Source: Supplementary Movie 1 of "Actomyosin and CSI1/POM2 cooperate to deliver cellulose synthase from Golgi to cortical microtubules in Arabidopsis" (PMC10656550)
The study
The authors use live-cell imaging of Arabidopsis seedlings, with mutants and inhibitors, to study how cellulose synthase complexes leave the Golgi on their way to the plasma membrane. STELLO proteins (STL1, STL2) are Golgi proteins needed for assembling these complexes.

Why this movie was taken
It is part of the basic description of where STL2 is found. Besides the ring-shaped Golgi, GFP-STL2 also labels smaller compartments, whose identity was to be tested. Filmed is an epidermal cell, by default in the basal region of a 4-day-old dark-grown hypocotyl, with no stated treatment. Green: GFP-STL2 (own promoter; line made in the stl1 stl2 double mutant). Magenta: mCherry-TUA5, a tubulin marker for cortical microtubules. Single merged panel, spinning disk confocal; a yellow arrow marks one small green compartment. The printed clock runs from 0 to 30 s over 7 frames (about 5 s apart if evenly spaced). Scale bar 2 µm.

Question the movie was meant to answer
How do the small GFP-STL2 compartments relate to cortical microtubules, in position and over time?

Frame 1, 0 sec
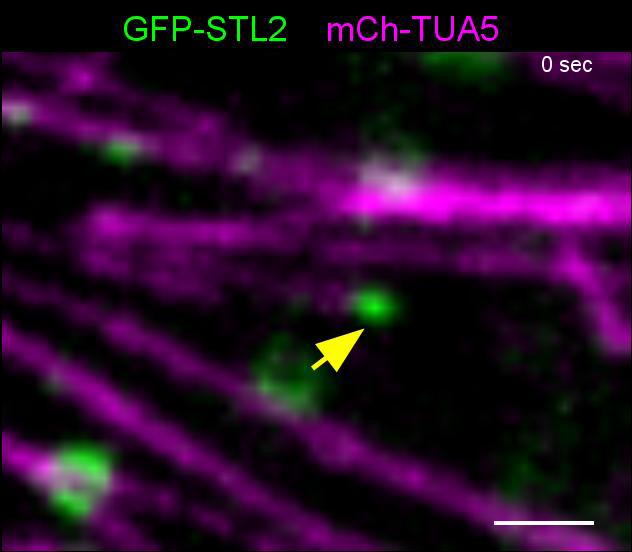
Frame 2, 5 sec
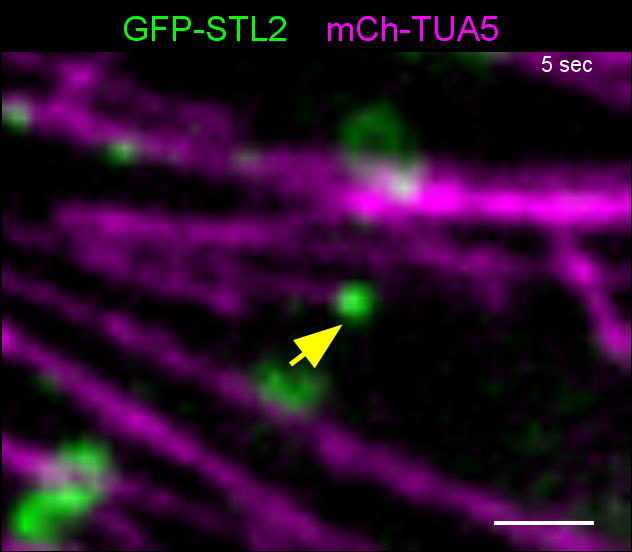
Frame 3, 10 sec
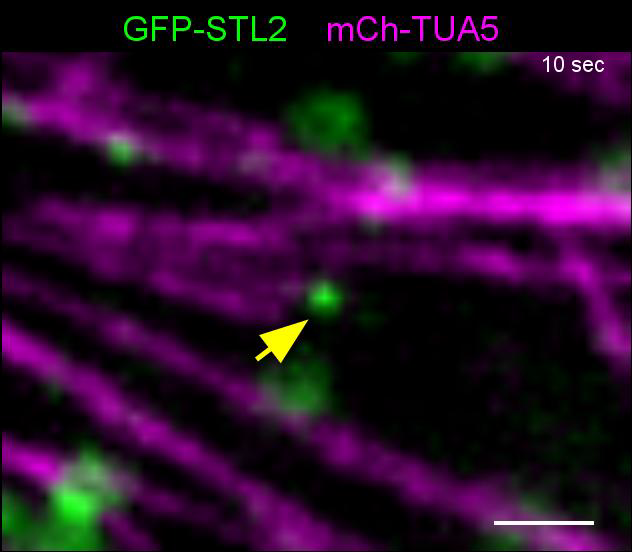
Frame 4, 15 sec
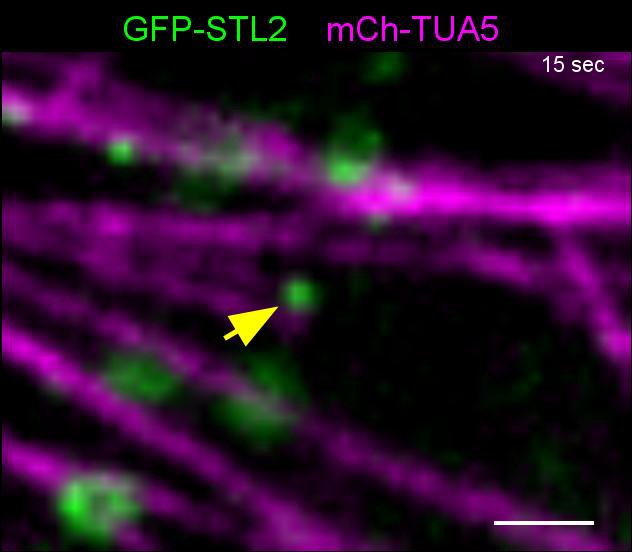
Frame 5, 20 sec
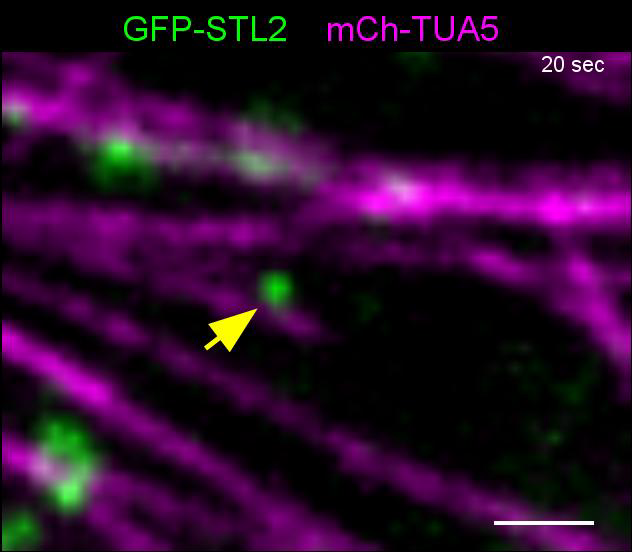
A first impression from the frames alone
A departing Golgi appears to leave a compact STL2 body held on the bundle. Seen: at 5 s the ring has a brighter spot where it meets the bundle. At 10 s the ring lies about 1 µm away with a thin STL2 link to the spot. The spot remains at 20 s without a Golgi. Inference: microtubule-held Golgi membrane is drawn out as the Golgi is carried off, which would be a route for forming small STL2 compartments. The first frame already has signal there, so the spot may have existed earlier and only been overlapped.

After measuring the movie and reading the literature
Moving Golgi appears to leave membrane on microtubules
In one event in a plant cell, a moving Golgi body is joined for one frame by a thin strand to a small spot on a microtubule bundle and the spot stays behind, which looks like an unlabelled example of the paper's own main discovery, although this clip cannot show that the spot was newly made.

The tests that would settle this cannot be run on this file: photoconversion, volumetric imaging, and frames before time 0. My attempt to separate spot from Golgi at time 0 failed. What follows is one event in one cell.

The first reader saw a Golgi ring leave a microtubule bundle while a compact STL2 spot stayed behind, joined to it for a moment by a thin strand. The pixels agree. The spot keeps its place within about 0.2 µm for 30 s. At 5 s the ring is brightest at the bundle. At 10 s the Golgi centre is 1.76 µm away, and the strand between is about 55 grey levels or more where added blur would give about 7-12. It remains after the spot's own shape is subtracted. At 20 and 25 s the spot stands alone. Bleed-through is unlikely, since the bundle elsewhere is almost free of green.

That Golgi membrane was held on the microtubule and drawn out into a new compartment is plausible but not shown. All 5 of 5 small spots followed near this bundle have signal in the first frame, so none is seen to be born. Spot plus ring wall would already give the 5 s brightness. At 30 s another or returning Golgi shows a weaker bridge to the same, by then isolated, spot, and older spots become linked while Golgi pass. A bridge need not mean birth. On the other side, the body at 10 s is larger than at 20-25 s, as stretched membrane would be.

In the paper's other movies, STL2 tails appear in 5 of 5 opened, and a spot is left after rupture in 2 of 5, Movies 2 and 7. In Movie 9 the Golgi returns to its tail; in csi1-3 the tail retracts and leaves nothing; Movie 3 was not scored for endings.

This process is the paper's headline result: 42 of 71 events ended in rupture, plotted in Fig. 2 and modelled in Fig. 6. The field here is Fig. 1d, whose 10 s panel contains this ring and spot, unmarked; its arrow follows a different spot.

I put tail-stretching at 50% and contact with a pre-existing spot at 43%. Repeated exchange between docked spots and passing Golgi would go beyond the paper, but the focal spot did not brighten and only 2 of 5 spots did, perhaps by overlap. Interest is low.

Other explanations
1. Pre-existing spot touched by passing Golgi, about 43%. For: 5 of 5 small bundle spots have signal in frame 1; Golgi pass older spots on the same bundle; links form between two older spots at 15-25 s (minimum between them 0 at first, 27 at 15 s, 46-48 at 20-25 s, 4.5 at 30 s); the 30 s bridge forms on an already isolated spot. Isolated-spot peak (about 130) plus ring wall (about 75-90) gives about 205, matching 202 at 5 s without transfer (inference). Against: the body at 10 s is larger and more elongated than at 20-25 s. The spot may be pre-existing and still physically joined, so this and tail-stretching overlap in part.
2. Chance overlap or depth projection without membrane continuity, about 6%. Against: at its lowest stretch the 10 s bridge is 5-8 times the added-blur expectation. For: no z data; a third dim object could lie in the gap; another ring protrusion (37) points elsewhere; two pairs of objects at 25 s give saddles of 45 and 56 where Golgi overlap bundle spots.
3. Artefact (bleed-through, drift, splicing), about 1%. Against: green elsewhere on the bundle is 0.5-6 while red is 57-99, drift is negligible, and no frames are repeated.
4. Golgi reversal or incomplete rupture at 15 s is a variant of the main explanation: a Golgi is near again, but its identity cannot be followed across 5 s gaps.

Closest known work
Nearest, opened: PMC10656550 (source paper): same process, marker, tissue and time scale, with far clearer examples. Left as new: only that one weaker, unmarked candidate event lies in Movie 1 / Fig. 1d.
PMC4906169 (opened, passages): STELLO at the Golgi and cellulose synthase assembly; small compartments called post-Golgi vesicles; no tails in the passages read.
PMC8745698 (opened, passages): vesicle tethering with actin and myosin; small compartments associate with microtubules; no Golgi tails in the passages read.
Crowell 2009 (PMC2685615: open attempted, not in the open collection) and Gutierrez 2009 (not opened): as cited by the source paper, some Golgi pause at and associate with these compartments, which fits the contact rival.

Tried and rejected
Template subtraction to ask whether the compact spot existed at time 0: failed in frame 1 (amplitude collapsed), poor in frame 2, so no claim either way. Gaussian fits in frames 3 and 7 had unphysical negative backgrounds; only contour sizes and the frame 5-6 fits are used. Contact brightness as proof of a distinct body: rejected, since another Golgi wall reaches 207 at 15 s. Mirror-blur estimate at 30 s is contaminated by the satellite, so the template residual is used. Saddle test: most listed pairs gave 1-34, but two at 25 s gave 45 and 56, so a saddle alone does not prove continuity. Ring-direction test: a second direction also protrudes. Golgi identity from 10 to 15 s could not be tracked. Contact at 15 s is not resolvable (path minimum 67 against 33 expected).

